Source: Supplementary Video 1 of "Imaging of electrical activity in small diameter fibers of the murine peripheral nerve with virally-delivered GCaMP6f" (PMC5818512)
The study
The authors inject an AAV1 virus carrying the calcium sensor GCaMP6f, under the CAG promoter, into the tibialis anterior muscle of adult female C57BL/6J mice. Five weeks later they remove the sciatic nerve with the attached common peroneal nerve, stimulate it electrically in a dish and image axons, to test whether an optical read-out of peripheral nerve is feasible.

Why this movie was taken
It is the example recording of axons in the excised common peroneal nerve during one stimulus setting, a 100 Hz train lasting 1000 ms (30 µs pulses, delivered through a glass suction electrode). Green is GCaMP6f fluorescence, which is brighter when calcium rises; the thin lines are labelled axons. Single field, spinning disk confocal, 63X oil objective, 23 °C. The paper's imaging rate is about 8 frames per second, so 65 frames would be roughly 8 s if none were dropped. No clock is visible in the frames supplied, and the frame at which stimulation starts is not stated. Scale bar 10 µm.

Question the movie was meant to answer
Does GCaMP6f fluorescence in individual axons change with electrical stimulation of the nerve, and if so in which axons, where along them and with what time course?

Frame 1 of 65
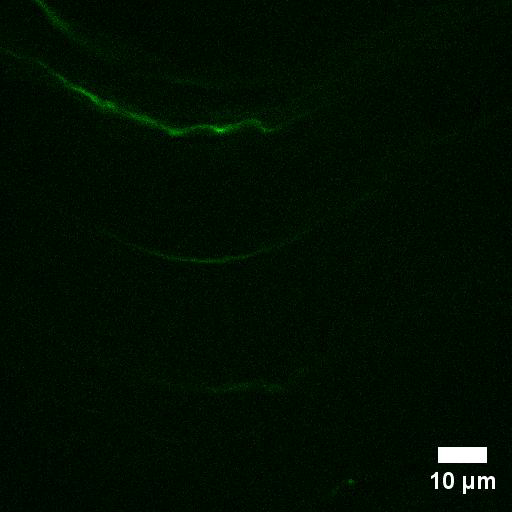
These are axons of the common peroneal nerve, cut off from their cell bodies but probably still excitable. AAV1 injected into tibialis anterior is presumably taken up by nerve endings and carried back to motor or sensory cell bodies, which make GCaMP6f and ship it down the axon. Only a few fibres show among many unseen neighbours, but GCaMP6f is dim at rest, so an invisible fibre may be unlabelled or merely low in calcium. The frame cannot tell motor from sensory axons, and myelin and Schwann cells are not visible.

An axon normally keeps its free calcium near 100 nM with pumps, exchangers and internal stores. Spikes are driven mainly by sodium, so a calcium rise would need another route, such as voltage-gated calcium channels, reversed sodium-calcium exchange or store release. The train tests whether up to 100 spikes in one second load the axon faster than it can clear calcium. Each spike should cross this roughly 100 µm field within about a millisecond, far too fast to follow at 8 frames per second.

The axons are probably at rest now, though stimulus onset is unknown. One wavy axon is clearly brightest, a thinner one below it is dim, and others are barely detectable. These differences could reflect sensor content, calibre or focal depth as much as calcium, so each axon must serve as its own baseline.

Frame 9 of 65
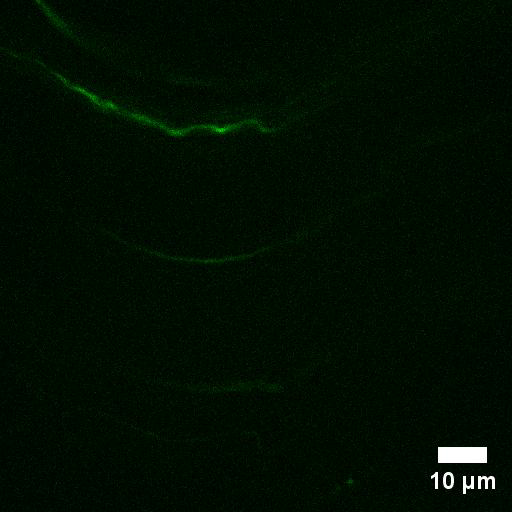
Most of the labelled axons hold their calcium steady over roughly the first second. GCaMP6f in the brightest axon and in the thin one below it varies no more than between neighbouring frames, with no wave or lasting rise. The bright spots on the wavy axon stay in place, so they probably reflect local calibre, sensor content or focus rather than brief calcium events. Nor is there obvious bleaching, so this stretch can serve as each axon's baseline.

The exception is a very faint axon below the others. Almost undetectable at first, it becomes traceable in frames 8 and 9, including a sharp hook, and by frame 9 its signal above local background stands clear of its own earlier noise. No other axon changes, so this is probably a small calcium rise in that axon alone, perhaps from one or a few spontaneous spikes. It is too small and too solitary to mark the start of a 100 Hz train with any confidence.

GCaMP6f usually responds within a few hundred milliseconds, so either the train has not begun or has only just begun, or calcium entry in most axons is still matched by buffering and clearance.

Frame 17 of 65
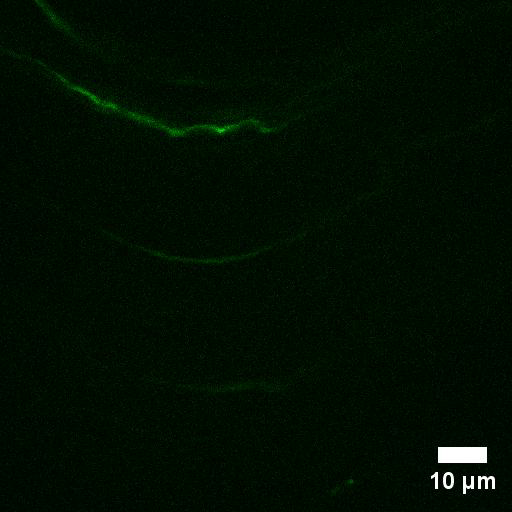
Most labelled axons still hold their calcium at baseline through roughly the second second. The wavy axon, the thin one below it and the fainter axon beneath that keep the same GCaMP6f signal within flicker, and the wavy axon's bright spots do not move or spread.

The lowest axon does not go on to load calcium: its signal stays slightly raised through about frame 12 and is back in background by frames 13–14. An appearance and fade over about half a second is what a small calcium transient would look like through GCaMP6f, whose calcium unbinding has a half-time of about 0.29 s at 20 °C in solution (PMC5138832). A focus change is less likely, because the neighbouring axons keep their brightness and sharpness. A response to a 1 s train should build for about eight frames and involve more axons, so this was probably spontaneous.

Either the train has not started, or these axons are not firing, or their spikes admit too little calcium to detect.

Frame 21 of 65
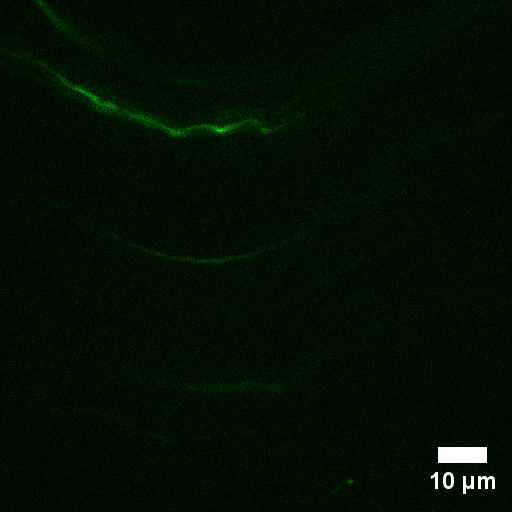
Labelled axons hold baseline calcium through frame 20, about 2.5 s in at the nominal rate. In frame 21 calcium begins to rise in at least two of them together. The wavy axon's GCaMP6f signal steps up by about a tenth of its resting value, several times its usual flicker, along most of its visible course, and the lowest axon, lost since about frame 13, is faintly traceable again. The thin axon below the wavy one stays level.

This is probably the first moment of calcium loading. If the train has just begun, up to a dozen spikes could fall within one frame, and GCaMP6f would only be starting to respond. The lowest axon's earlier small transient means that its change alone would not prove a stimulus, but the wavy axon did not take part in that one, and the shared onset now points to a common cause. A focus shift is unlikely because the axons stay in place and the middle axon keeps its width and brightness. A real calcium response should keep growing over the next few frames.

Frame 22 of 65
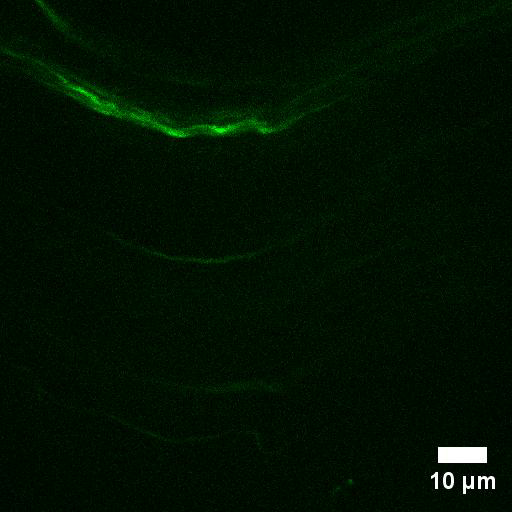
Calcium is now clearly rising in some axons but not others. The wavy axon's GCaMP6f signal jumps from about a tenth to almost nine tenths of its resting value above baseline within one frame, about 0.12 s at the nominal rate. It brightens along its whole visible course, with no front travelling along it, as expected if spikes cross the field in about a millisecond and calcium enters at many places. Faint strands emerge beside it, and its continuation past the last bend is traceable much farther. These strands are probably labelled neighbours too dim to see at rest. The lowest axon also strengthens, and an upper axon on the other side of the wavy one, entering at the field's edge, brightens by about a fifth. That makes frame 21 the likely start of the rise.

The thin middle axon does not change, so it may not be recruited, or its spikes may admit too little calcium. Its steady brightness and sharpness, with the wavy axon's bends and bright spots in place, argue against a focus shift as the cause. The timing fits the train's start, though the entry route remains unknown.

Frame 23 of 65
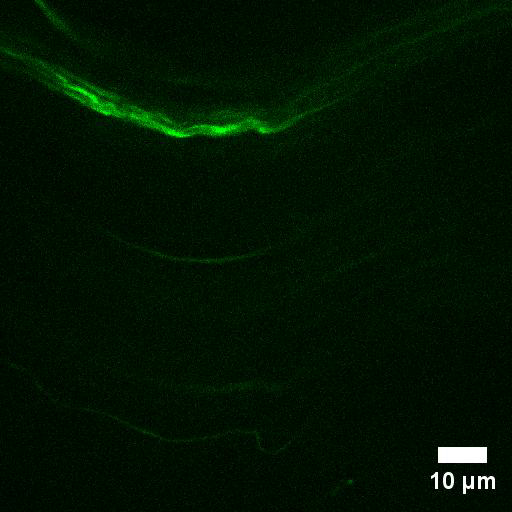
Calcium keeps building in the responding axons, as expected if successive spikes add calcium faster than pumps, exchangers and buffers remove it. The wavy axon and its close neighbours gain GCaMP6f signal for a second frame, and their continuations past the last bend can now be followed almost to the edge of the field. The lowest axon, patchy a frame ago, is now a continuous thin line through its sharp hook. Its whole visible course lights up, which suggests distributed calcium entry rather than spread from one site, although its central stretch may be slightly ahead of its ends.

A further group joins: faint fibres invisible at rest appear between the middle and lowest axons, running parallel to them. They are probably labelled axons too low in resting calcium to show until they load.

At 100 Hz about 12 spikes fit in each frame. Their 10 ms spacing is much shorter than GCaMP6f decay, so signals should sum into a ramp.

The thin middle axon and the fainter one beneath it gain nothing once the hazier surroundings are allowed for, so the response remains selective. Whether the silent axons fire is still unknown.

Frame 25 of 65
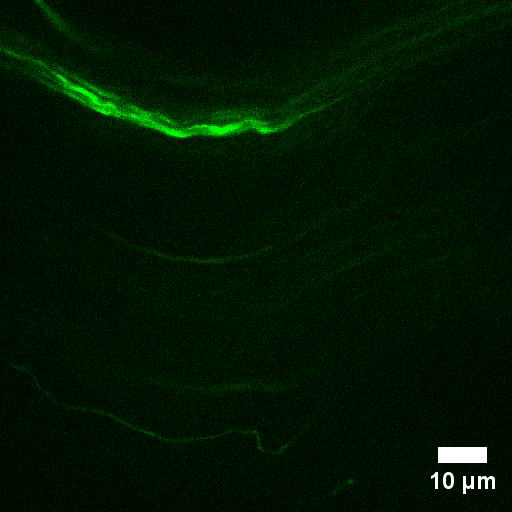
Calcium is still accumulating about half a second after the rise began, around 50 spikes into the train if it started near frame 21. The wavy axon and its neighbours gain more GCaMP6f signal, and several parallel strands are now distinct past the last bend. Some of their brightest parts are at the display limit, so any apparent slowing there could not be taken as a calcium plateau. The lowest axon also strengthens and can be followed beyond its hook, and the upper axon keeps rising.

The fibres between the middle and lowest axons brighten further and now form distinct parallel lines, so they belong with the responders: their rise is in step with the wavy group. The middle axon's central segment stays level. The strand that appears along its outer course probably belongs to one of these recruited neighbours overlapping it, since an axon that loaded calcium should brighten at its centre too, although uneven loading cannot be excluded. Differences in firing, calcium entry, clearance or sensor content could all explain the unequal responses; the frames cannot separate them.

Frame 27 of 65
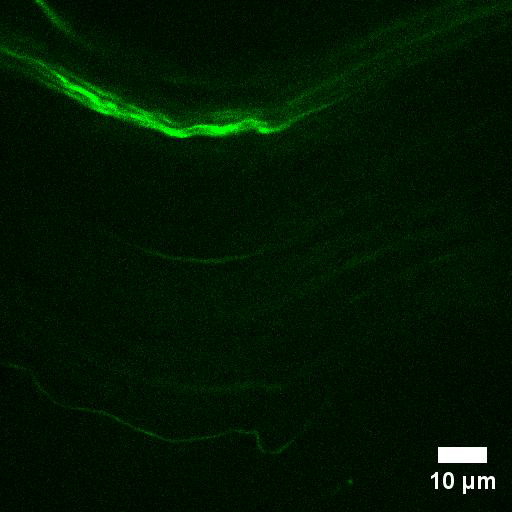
Calcium gain is slowing in the strongest responders, although the train, if it began near frame 21, would still have about a quarter of a second to run. The wavy axon and its neighbours add only about a quarter as much GCaMP6f signal per frame as in the first full frame of the rise, and the slowing also appears in their dimmer continuations, where the display limit matters less. In the wavy axon itself about one pixel in six is at that limit, which exaggerates it. Extrusion growing as calcium rises, sensor saturation or spike failure could each contribute. In mouse tibial nerve, nodal calcium signals also approached a steady level during a 100 Hz train, attributed to influx and extrusion coming into balance (PMC5516017).

The lowest axon and the fibres between it and the middle axon are still loading: the lowest axon can now be followed from the edge of the field past its hook, again with no travelling front, and the fibres grow sharper against the haze.

The middle axon's centre stays level, and its outer stretches vary only within noise, so it still shows no convincing calcium response.

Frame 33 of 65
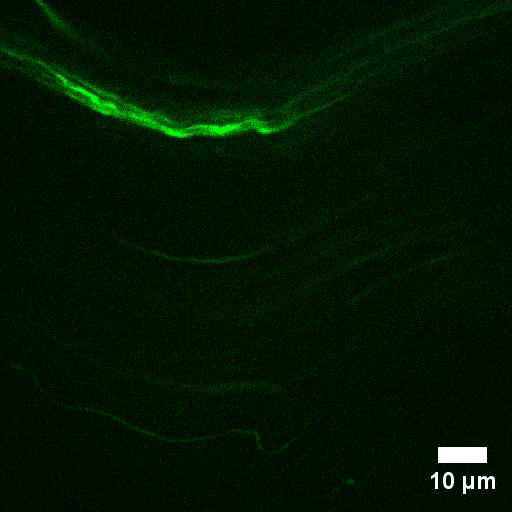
The axons pass from calcium loading to recovery in this interval. GCaMP6f keeps rising slightly to a peak at about frame 29 in the wavy group, the upper axon and the fibres beyond the middle axon, and at about frame 30 in the lowest axon, then falls in all of them. The climb from frame 21 thus lasts about 1 s at the nominal rate, the length of the train, so loading probably stopped because spike-driven entry stopped.

The lowest axon recovers fastest. It loses about half of its response between frames 30 and 33, less than 0.4 s, with no front of recovery travelling along it. Unbinding of GCaMP6f has a half-time of about 0.29 s at 20 °C in solution (PMC5138832), so its calcium may be falling faster still than the signal shows.

The wavy group and the faint fibres have lost only about a quarter of their response by frame 33. Their larger load may take longer to clear. Some bright pixels at the display limit hide part of the fall in the wavy axon, but not in its dimmer continuation. The middle axon's centre still holds level.

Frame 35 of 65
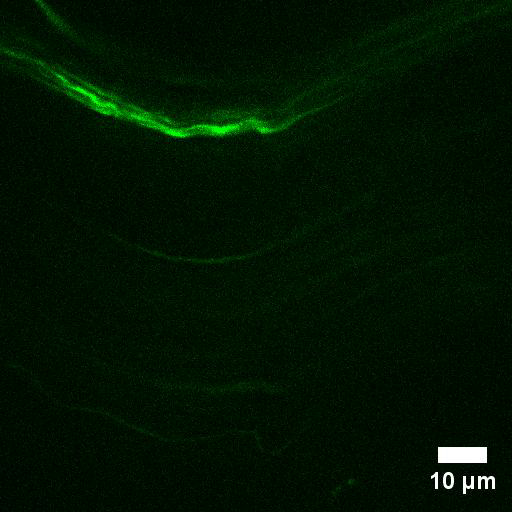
Calcium clearance continues about three quarters of a second after the train should have ended, if it began near frame 21. The lowest axon loses more GCaMP6f signal in both frames and keeps under a third of its peak response, so it is faint and patchy and heading for rest. The wavy axon and its neighbours also lose ground, in their dim continuations as well as along the wavy course, but still hold more than half of their response. Both groups fade along their length at once, as expected if pumps and exchangers distributed along the membrane, with local buffers, remove calcium.

The fibres between the middle and lowest axons fade with the others, to roughly half of their peak response. Having risen and fallen with the stronger responders, they look like axons with the same evoked response and less visible sensor. The middle axon's centre stays level and as sharp as before, so the fading is not a general loss of focus.

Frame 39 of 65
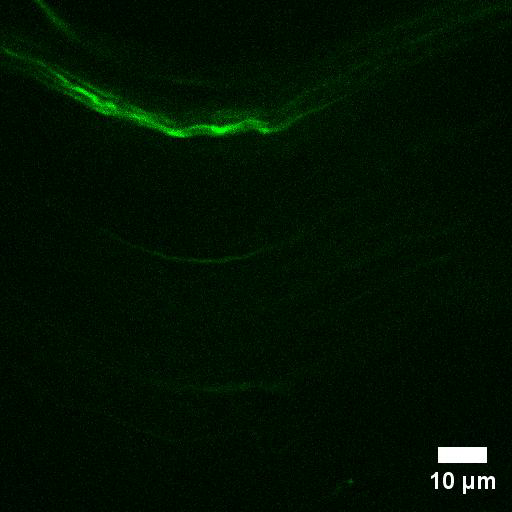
Calcium clearance is now slow in the strongest responders, about 1.25 s after the train's end if it began near frame 21. The wavy axon and its neighbours lose GCaMP6f signal gradually over these four frames and dim together along their length, yet the wavy axon still holds over half of its peak rise. Unbinding of GCaMP6f takes a few hundred milliseconds, so a tail this long probably reflects slow calcium removal: a large load meeting limited pump and exchanger capacity, perhaps with mitochondria or other stores releasing what they took up.

The lowest axon drops to barely traceable fragments, less than a tenth of its peak response. Its fall has a time constant of about 0.4 s, close to the sensor's own unbinding, so its calcium probably cleared quickly and the sensor set the pace. Clearance therefore differs between axons in the same field.

The fibres beyond the middle axon lie between these two, fading but still visible as parallel lines. The middle axon's centre remains level.

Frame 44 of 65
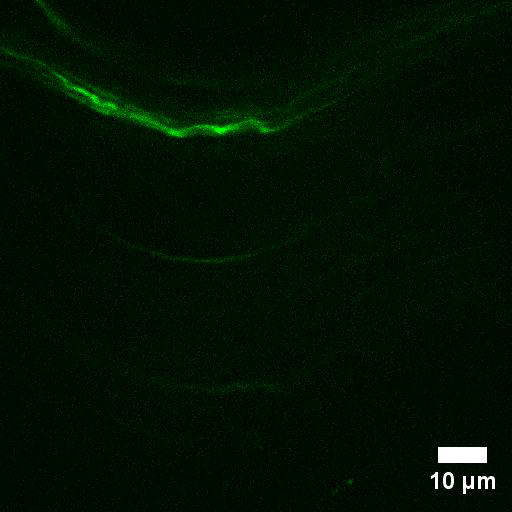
Calcium clearance continues, but slowly: the axons with the largest load are almost 2 s past the train's end, if it began near frame 21. The wavy axon's excess GCaMP6f signal falls by about a fifth over these five frames, and its neighbours fade too, yet the wavy axon still shines at about twice its resting level. A slowing decline is expected as falling calcium leaves pumps and exchangers less to remove; release from mitochondria or buffers could prolong it, but the frames cannot show this. Bleaching is unlikely to explain the fall, because the middle axon's centre stays nearly level under the same illumination.

The lowest axon's last fragments sink into background, so it is again as undetectable as before its response. The fibres beyond the middle axon continue to fade on a time course between these two. No axon shows a renewed rise.

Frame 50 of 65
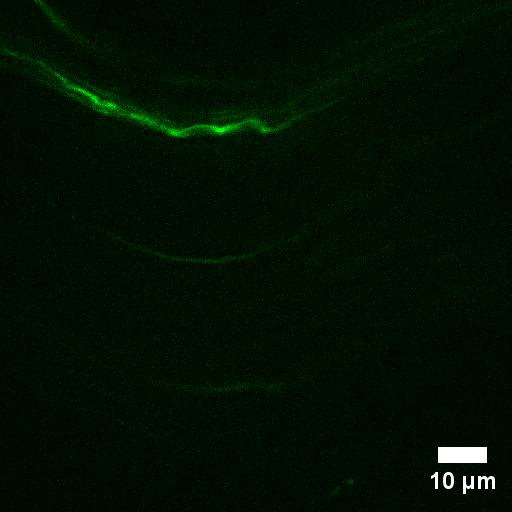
Calcium in the strongest responders keeps easing toward rest along the same shallow tail, now about 2.6 s after the train's end if it began near frame 21. The wavy axon loses about a fifth of its remaining excess over these six frames and still gives about twice its resting GCaMP6f signal. Its close neighbours also fade, so the wavy axon stands out more cleanly from the strands beside it and past the last bend.

The remaining excess is therefore substantial in fluorescence. It may be smaller in calcium, because GCaMP6f responds steeply, with a Hill coefficient near 2.8 at 20 °C in solution (PMC5138832). Calcium probably leaves slowly as pumps and exchangers approach their resting balance. Bleaching adds little, since the middle axon's centre and the faint axon beneath it stay level.

No axon reloads, and the lowest axon remains undetectable, so nothing here suggests a second train-like response.

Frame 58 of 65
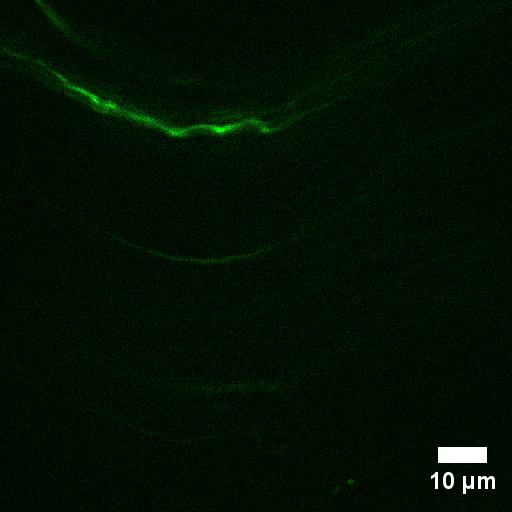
The strongest responders are still above rest about 3.6 s after the train's end if it began near frame 21. Over eight frames the wavy axon's GCaMP6f signal drifts down slowly, and it remains over one and a half times its resting level, while its continuation past the last bend and the strands beside it fade slightly. Calcium removal has become very slow, so either a small leak or release nearly balances extrusion, or the last of a large load is leaving against limited capacity.

The lowest axon shows a new, small calcium transient. Absent at frame 55, it appears within one frame along much of its course, including part of its hook, and stays visible through frame 58 at about a tenth of its evoked peak. No other axon rises with it, and the axons above keep their place and sharpness, so a focus shift is unlikely. It resembles the brief event in the same axon at frames 8–12. Both probably reflect a few spontaneous spikes or a local calcium entry in that axon, and both differ from the evoked response in being small and solitary.

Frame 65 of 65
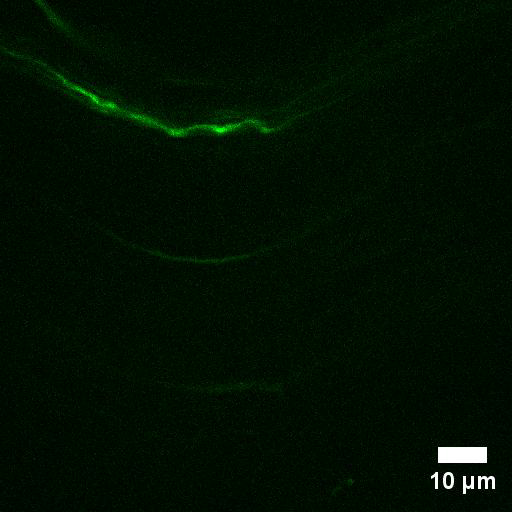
The strongest responders have not fully recovered about 4.5 s after the train's end, if it began near frame 21. The wavy axon's GCaMP6f signal is drifting down very slowly and still stands roughly three quarters above its resting level. The other responders end at or only slightly above their starting level.

The lowest axon's small transient ends: still visible at frame 59, it fades at frame 60 and sinks into background, a total life of about half a second. That abrupt start and short decay fits a brief calcium entry seen through GCaMP6f.

Across the movie, the wavy axon, its close neighbours, the upper axon, the fibres between the middle and lowest axons and the lowest axon share one convincing calcium response: a rise lasting about 1 s along their visible lengths, then a decay that takes less than a second in the lowest axon and many seconds in the wavy one. The middle axon's centre and the faint axon beneath it show no clear response, which does not prove they failed to fire. Without a stimulus marker or a repeat, the link to the train rests on timing, and the calcium entry route remains unknown.

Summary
These are axons in an excised nerve. They normally hold free calcium low with pumps, exchangers and buffers, and a spike train can raise it when entry outpaces removal. For about 2.5 s at the nominal rate (frames 1–20), the labelled axons stayed at baseline, apart from a small, brief rise in the lowest axon at frames 8–12. From frame 21 the GCaMP6f signal rose together in the wavy axon, the strands beside it, an upper axon, a group of faint fibres between the middle and lowest axons, and the lowest axon. It climbed for about 1 s to a peak at frames 29–30 (about 3.6 s), with no travelling front, then fell. The lowest axon recovered with a time constant of about 0.4 s, close to the sensor's own unbinding, and was in background by frame 44. The wavy axon fell first over about a second and then much more slowly, and was still roughly three quarters above its resting level at frame 65 (about 8 s). The middle axon's centre stayed level throughout. The lowest axon had a second small, solitary transient at frames 56–59. Calcium summing over many spikes and then being cleared at different rates probably explains the main response, but spikes were not recorded.

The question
Yes, in some axons, with one limit on cause. Frames 20, 22 and 29 show the wavy group, the upper axon, the faint fibres beyond the middle axon and the lowest axon brightening along their visible lengths; frames 33, 44 and 65 show the unequal decay. The middle axon's centre and the faint axon beneath it show no convincing response under the same conditions, which argues against bleaching, focus or illumination as the cause. The 1 s rise matches the 1 s train, and different axons start and peak together. Stimulation is therefore the likely cause, but there is no onset marker, repeat or unstimulated control here. Up to a fifth of the wavy axon's pixels reach the display limit at the peak, so its amplitude is underestimated. No focus shift was found.

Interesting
1. Resting brightness does not predict response: the lowest axon and the faint fibres are nearly invisible at rest yet light up, while the visible middle axon stays level. This could reflect differences in spiking, calcium entry or sensor state. The contrast is certain, its cause is not. Test with graded stimulus strengths, electrical recording, and a calcium ionophore to check each axon's sensor.

2. Calcium rises along whole visible lengths without an obvious nodal hot spot. In myelinated tibial axons it starts at nodes and falls off with a length constant of about 12 µm, spreading at about 34 µm/s (PMC5516017). The lowest axon instead loads along 50 µm or more within a few frames, with only a slight lead in its centre. Distributed entry in unmyelinated axons would fit, and the movie's legend calls the responders small-diameter fibres. Confidence is moderate. Test with faster imaging, myelin and node markers, and blockers of calcium channels, sodium-calcium exchange and store release.

3. Clearance differs between axons in one field: under a second in the lowest axon, many seconds in the wavy one. A larger load, slower extrusion or mitochondrial release could sustain the wavy tail; sensor saturation may add to the apparent difference. The difference is fairly certain. Test with varied train lengths, longer recordings, a calibrated low-affinity sensor and mitochondrial uptake or release blockers.

4. The lowest axon shows two small half-second events outside the main response, each about a tenth of its evoked peak or less. They may be spontaneous spikes, perhaps from the cut ends. Confidence that they are calcium events is moderate; their origin is a guess. Test with unstimulated recordings and tetrodotoxin.

